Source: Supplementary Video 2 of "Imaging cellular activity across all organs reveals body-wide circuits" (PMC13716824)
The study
The authors develop WHOLISTIC, a method that combines a calcium sensor expressed in almost all cells with fast volumetric fluorescence microscopy and computational analysis, to record activity throughout the body of live young zebrafish.

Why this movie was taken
It is part of the basic description of the method, giving a view from above; most of the study's imaging is from the side. The fish is Danio rerio, 7 days post-fertilization, Tg(ubi:tTA;TRE:GCaMP7f). GCaMP7f fluorescence rises with intracellular calcium; resting brightness also varies with sensor expression and cell type. The dark purple to yellow colouring appears to be an intensity scale for this single channel. No stimulus or drug is mentioned. Single main panel with a small fish schematic above; the caption says major organs are indicated. Spinning-disk confocal; the title card says 20x 0.75 NA, the caption 10x 0.45 NA. Raw data, so tissue movement is not corrected. Sped up about 50x; frame interval and total duration not stated. Scale bar 100 µm.

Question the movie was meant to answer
Can calcium signals be followed across the body from above, and where and when, if at all, does fluorescence change?

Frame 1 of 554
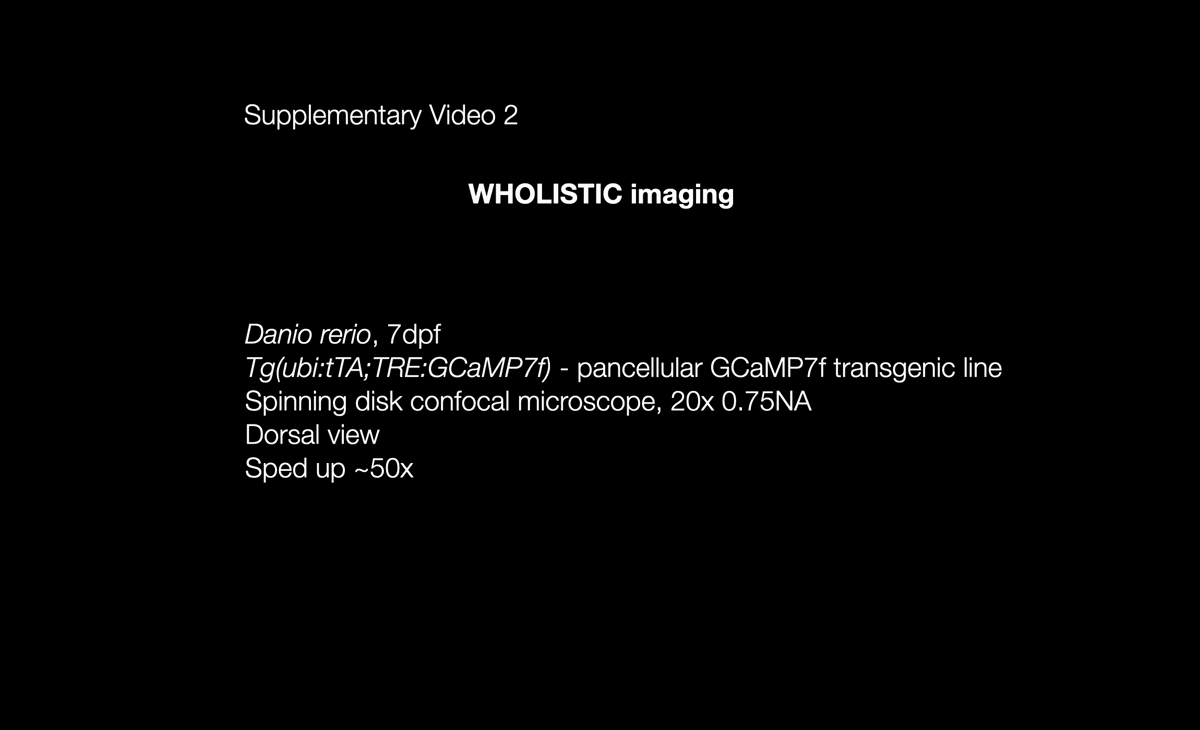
A week-old zebrafish larva is a nearly transparent animal whose brain, heart, gut, liver, muscle and skin already work together, and nearly all of its cells use calcium as an internal signal. Cells hold cytosolic calcium near 100 nM and let it rise when channels in the plasma membrane open or the endoplasmic reticulum releases its store. In neurons the rise follows spiking, in muscle it triggers contraction, and in epithelia, glia and gland cells it can be slower, often driven by IP3, and may pass between neighbours as waves.

In this line the ubiquitin promoter drives the tTA activator, which switches on GCaMP7f through TRE, so almost every cell type should report its calcium. Steady brightness will partly reflect how much sensor a cell makes, so activity has to be read from changes over time. Because the data are not motion-corrected, heartbeat, gut movement or twitches could imitate such changes, and at about 50x speed single neuronal or cardiac events will probably be blurred together or missed, favouring slower signals.

The movie asks whether these signals can be followed from above without any stated stimulus. This opening frame is only a title card, so the larva's physiological state is not yet visible.

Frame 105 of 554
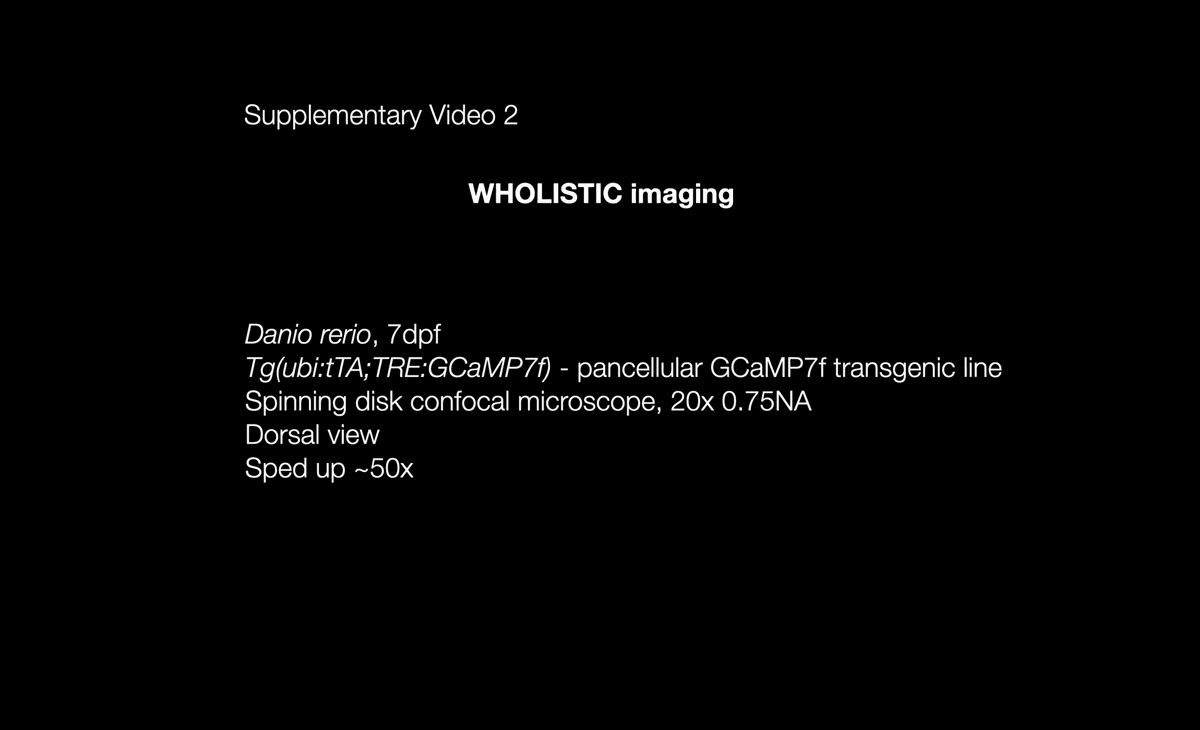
The larva has not yet come into view: the title card is unchanged through frame 105, so this interval says nothing about calcium in any tissue, and the absence of signal here should not be read as quiet cells. It also means the recording of the living fish occupies at most the remaining four-fifths or so of the movie, and any timing of calcium events has to be counted from the first image of the animal, not from frame 1.

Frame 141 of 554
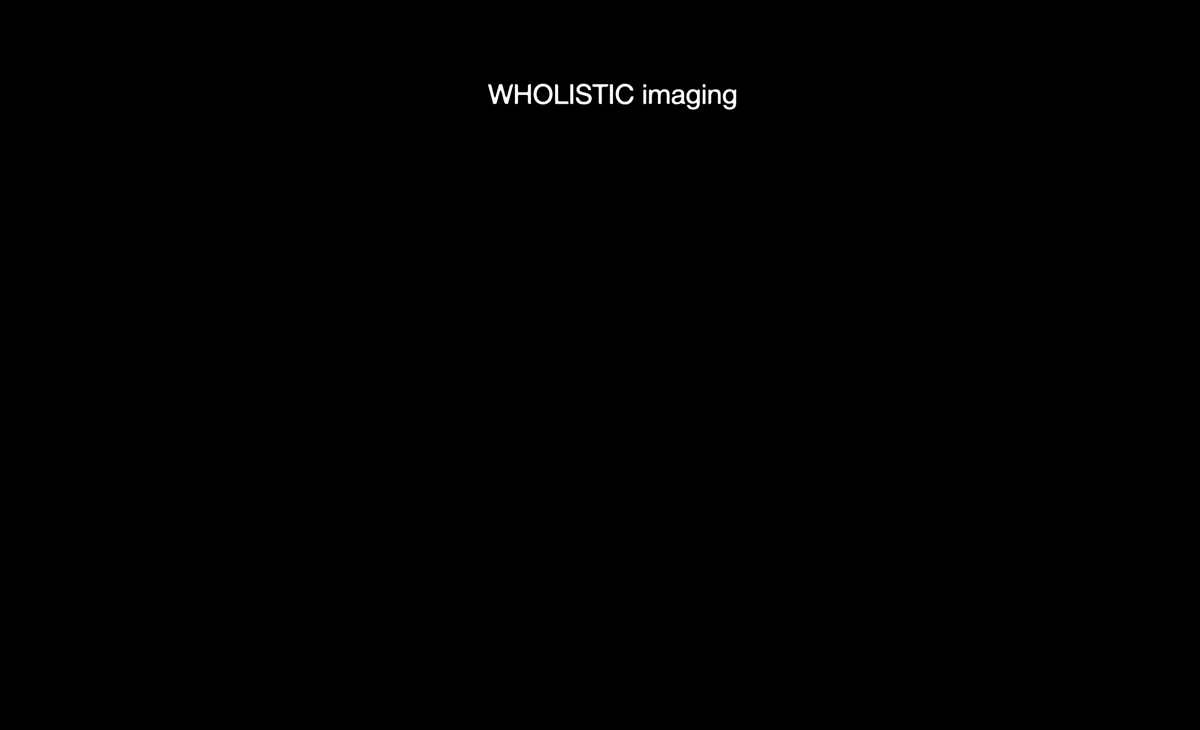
The larva is still out of view through frame 141: the title card fades away and leaves only a heading on an empty background, so no cell has yet reported its calcium. The darkness is a transition in the edited movie; it is neither unlabelled tissue nor a drop in GCaMP7f fluorescence. Nothing here bears on whether the fish's organs are active or quiet.

The recording of the animal can now fill at most about three-quarters of the movie. When the fish appears, its first image will set only a resting pattern, in which sensor expression and baseline calcium are mixed together; calcium activity will need a later rise or fall in a structure that stays in place.

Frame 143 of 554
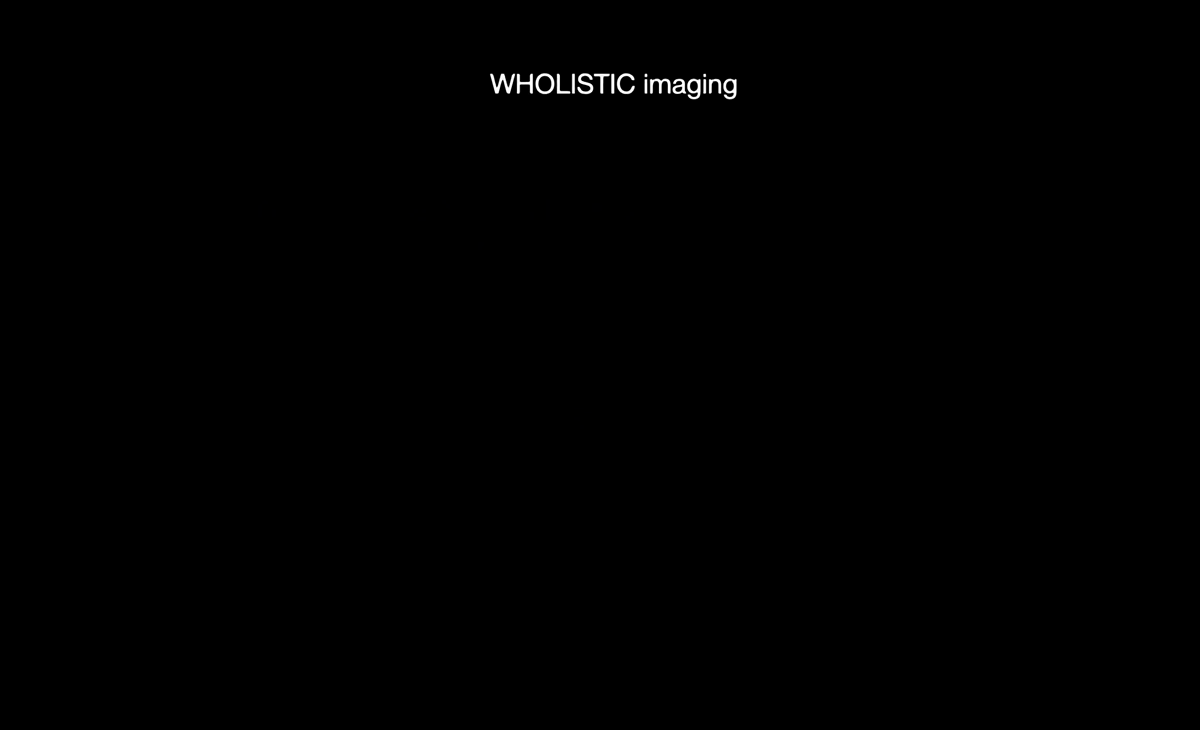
The larva still cannot be read at frame 143: no tissue is resolved and no cell's GCaMP7f signal can be followed, so these two frames say nothing about calcium in any organ. Only the heading shifts. A barely detectable trace below it appears when the frame is strongly brightened, and this could be the first hint of the next scene fading in or a residue of the title card; it is too faint to assign to any tissue.

If the fish does fade in from here, all its organs will brighten together because of the edit, and that shared rise should not be taken for a body-wide calcium increase. A real calcium response would more likely differ between tissues in timing and size, so the baseline should be set only once the picture has reached a steady level.

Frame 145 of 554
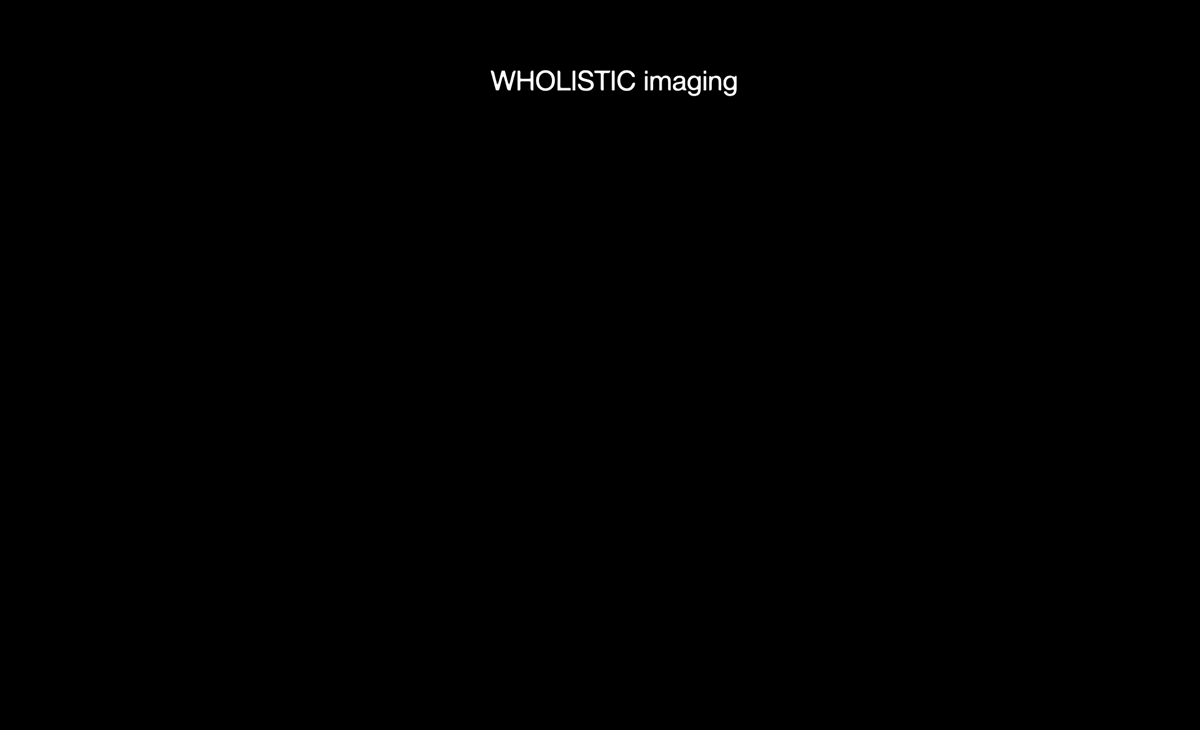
The larva is not yet visible, and none of its cells can be read for calcium. Faint fragments that were at the limit of detection at frame 143 stay in place and are joined by others by frame 145, but they form rows of letter-like and arrow-like strokes, so they are printed labels fading in and not tissue. Because they grow in number, the next scene is starting, and the residue of the title card suggested as an alternative earlier can be set aside.

When tissue does appear, the first to emerge would simply be those with the brightest GCaMP7f, through strong sensor expression, high resting calcium or densely packed cells. Their order of appearance will therefore say nothing about which organ became active first.

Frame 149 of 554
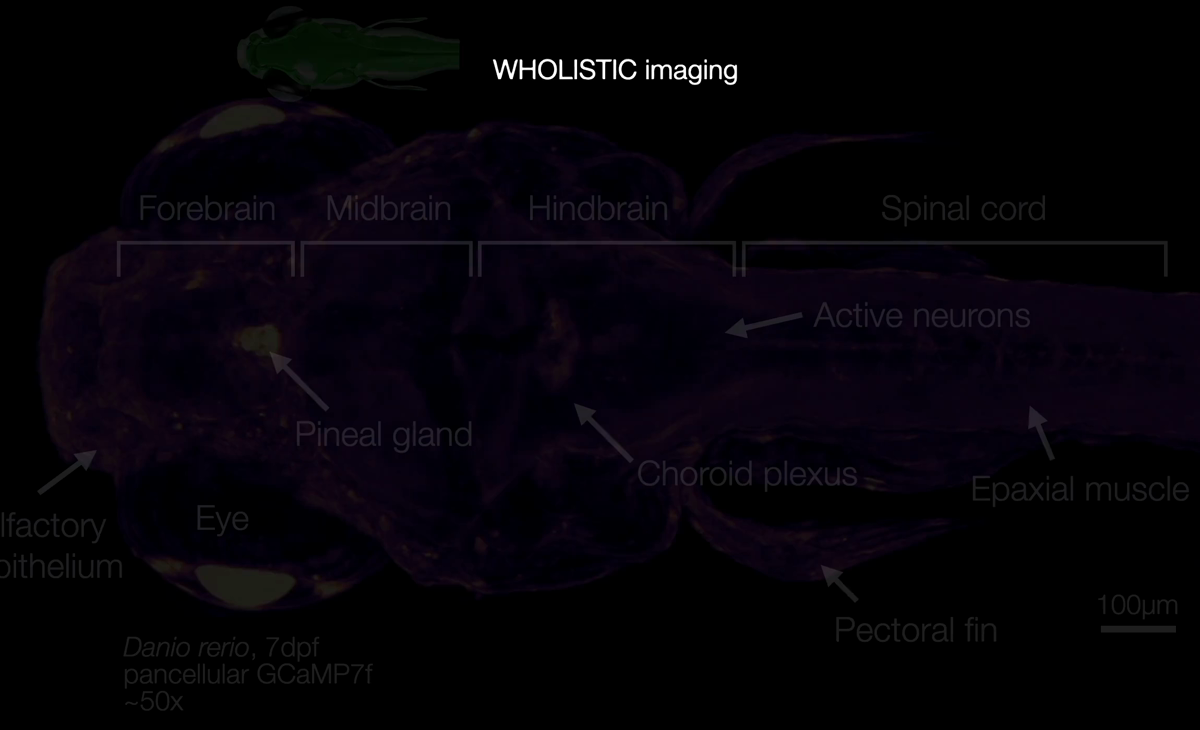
The larva is now in view and shows its first whole-body GCaMP7f pattern, but no tissue has yet shown a calcium change: brain, muscle, fins and printed labels all brighten together, as a fade-in would produce.

The lenses, the pineal gland and, less strongly, the choroid plexus stand out from the dimmer brain and epaxial muscle. Lens fibre cells are densely packed and keep proteins for life, so they probably hold accumulated sensor, though lens autofluorescence could add to it. Pineal photoreceptors elsewhere admit calcium through cGMP-gated channels in darkness, and choroid plexus epithelium secretes cerebrospinal fluid into the ventricle; either could have high resting calcium, but strong expression would look the same. Likewise, the "active neurons" label marks the authors' finding, not activity seen here.

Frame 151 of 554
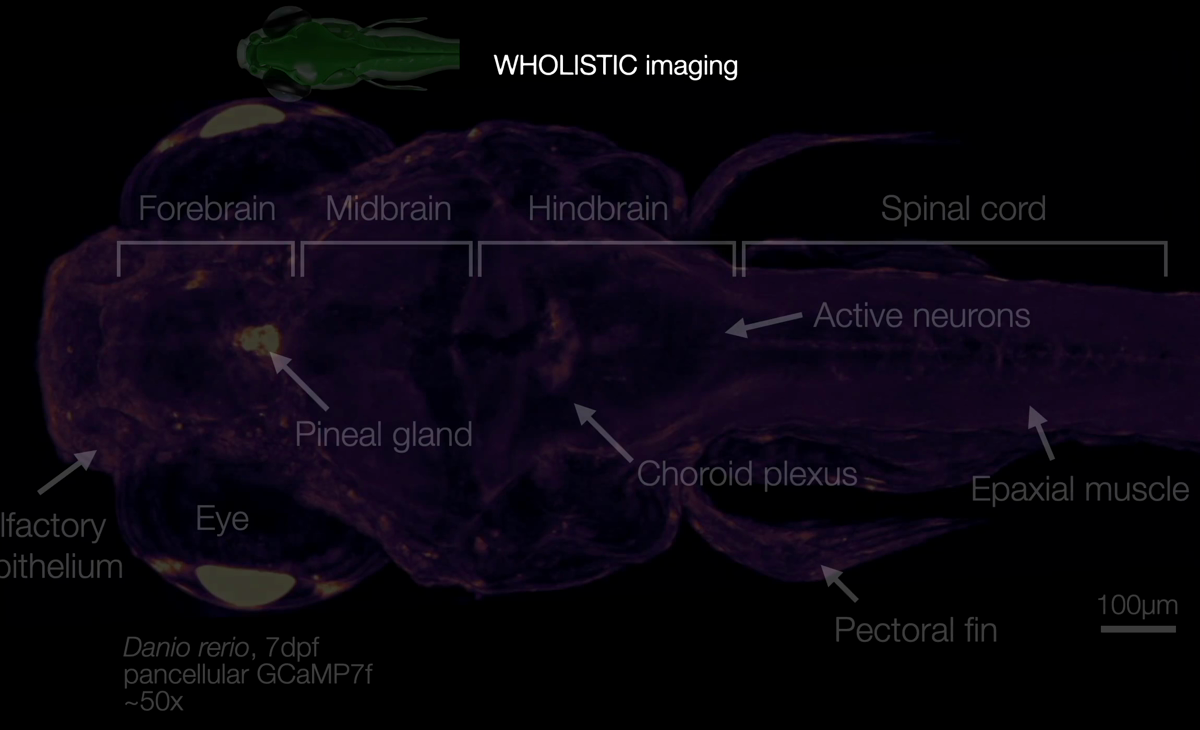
The larva shows no separable calcium change over these frames: brain, muscle, fins and lettering keep brightening together, so the fade-in still accounts for the rise and the baseline cannot yet be set.

The clearer picture does show where calcium could be hard to read. The pineal gland now resolves into a cluster of bright clumps, probably groups of cells, so later flicker could be compared within the organ. The eye is dark around its bright lens, probably because melanin in the retinal pigment epithelium absorbs light and little of the retina lies in this plane; it should not be taken for a silent retina. The dark midline gap just in front of the choroid plexus is probably fluid-filled ventricle, which has few cells to carry sensor, although a fold between brain regions that leaves the focal plane would look similar.

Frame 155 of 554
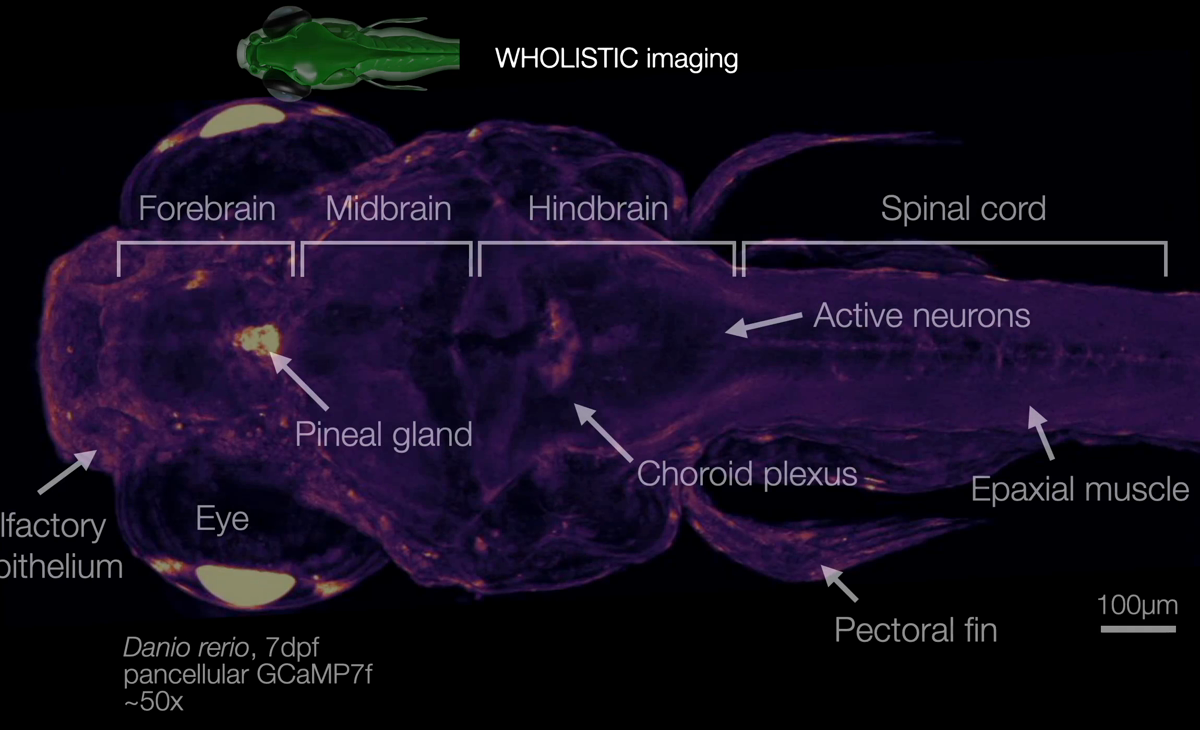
The larva still gives no separable calcium change: its tissues and the printed labels brighten together as the fade-in continues, and no cell changes relative to its neighbours. The animal keeps its position, with no twitch or fin stroke, so the muscle shows no sign of contraction, though so short a stretch says little about its usual state.

The small bright spots scattered over the snout and around the eyes keep their places and relative brightness. They are probably individual skin or sensory cells with more sensor or higher resting calcium, and a later flash in one should be easy to pick out. Along the trunk midline, the dark patches are probably melanophores of the dorsal stripe, whose pigment would shade the spinal cord beneath.

The lens and much of the pineal gland look flat at the top of the intensity scale, so my earlier hope of comparing flicker within the pineal holds mainly for its dimmer edges; rises in the core could be hidden.

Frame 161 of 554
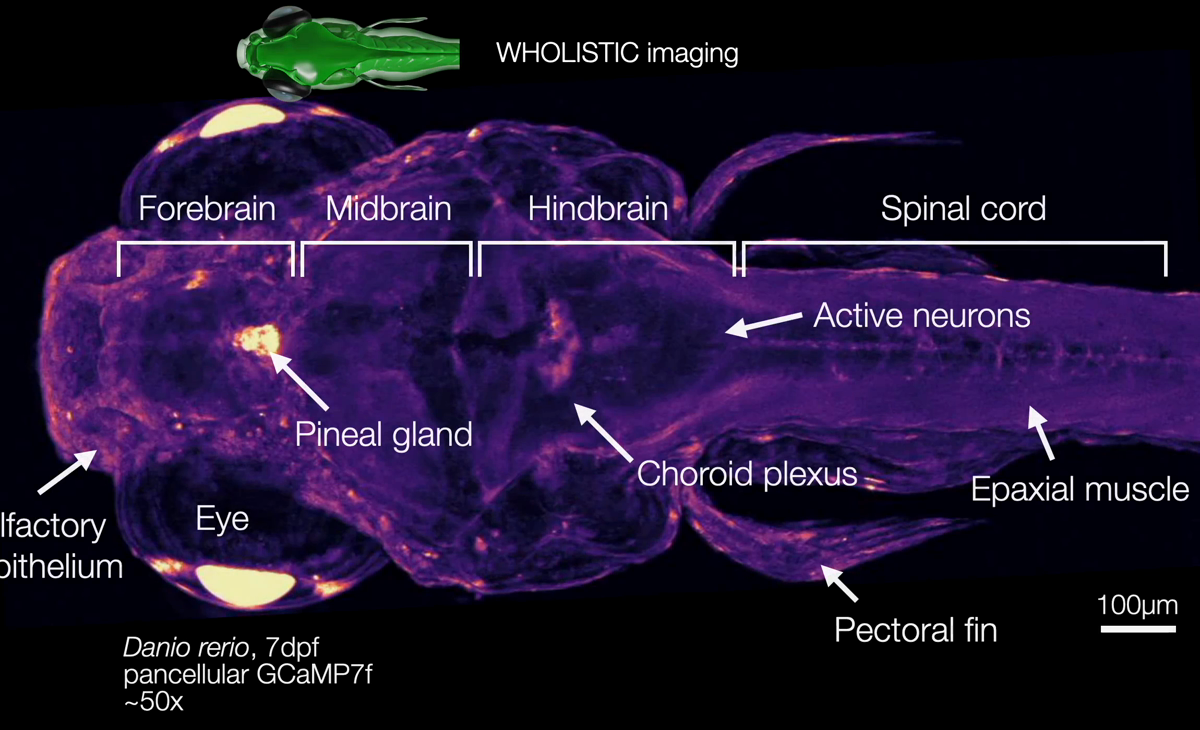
The larva still shows no separable calcium change, but its tissues and the labels are now almost at a steady level, the whole picture gaining only about 4% over the last frame, so frame 161 is a close, if not final, baseline. Brain, trunk and fins keep their positions and relative brightness.

At this baseline the epaxial muscle is evenly dim and still, as expected of resting fibres: in skeletal muscle generally, SERCA pumps hold calcium inside the sarcoplasmic reticulum until a motor neuron triggers its release. A contraction should therefore bring both a fluorescence rise and movement, which raw data may not separate cleanly. The caudal hindbrain beneath the "active neurons" arrow is also dim, with no cell flashing, so any activity there has yet to appear.

The pectoral fins look different, a thin curved strip on one side and a broader blade on the other. They are probably cut at different angles by the focal plane, so this is not evidence of unequal calcium.

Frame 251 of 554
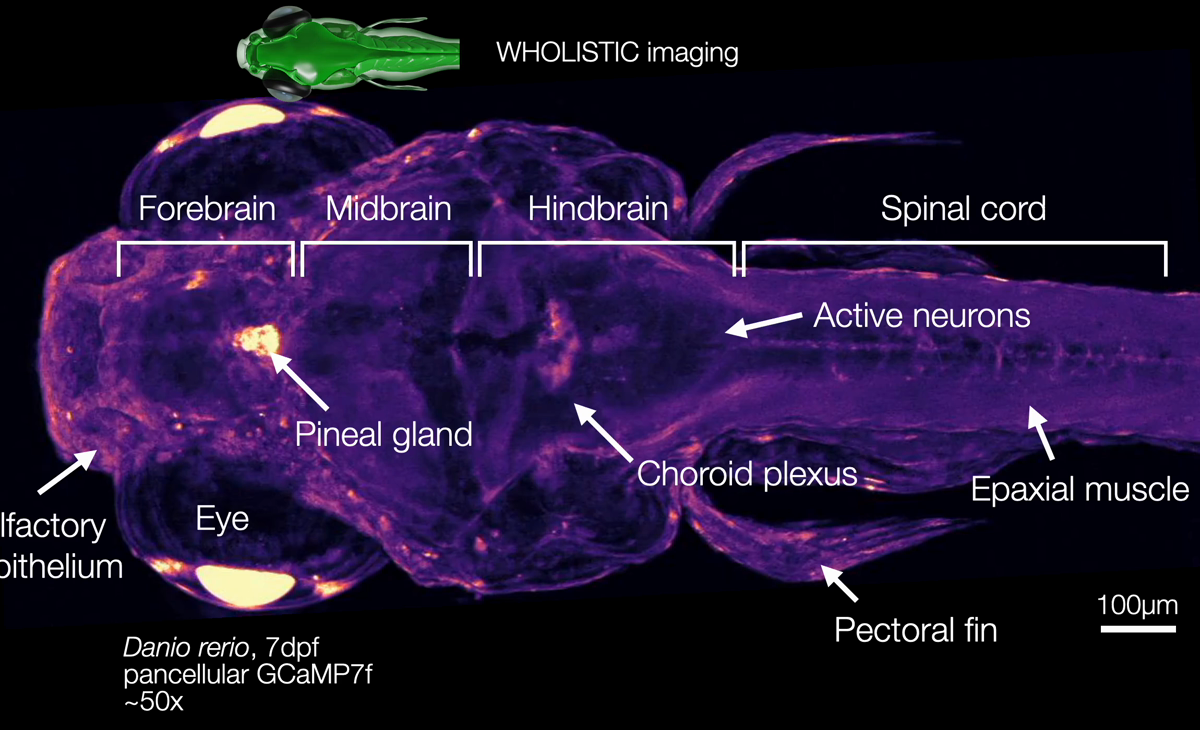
The larva shows no calcium change or movement through frame 250, because one image is held so the labels can be read: the pineal clumps, choroid plexus, bright facial cells, caudal hindbrain and epaxial muscle are all frozen. At 251 a second image of the fish replaces it, and differs only by faint grain over the whole body, with no tissue clearly brighter or dimmer.

The freeze is therefore an editing choice and not a quiet animal. At 50x and an ordinary playback rate, 90 frames would cover a couple of minutes of the fish's life, in which heartbeat, blood flow, small eye or fin movements and spontaneous neuronal firing would usually leave some trace.

The held image still serves as a baseline, but as a single time point. My earlier remarks on still muscle and the lack of flashing hindbrain cells describe that frozen picture, and should not count as evidence of rest.

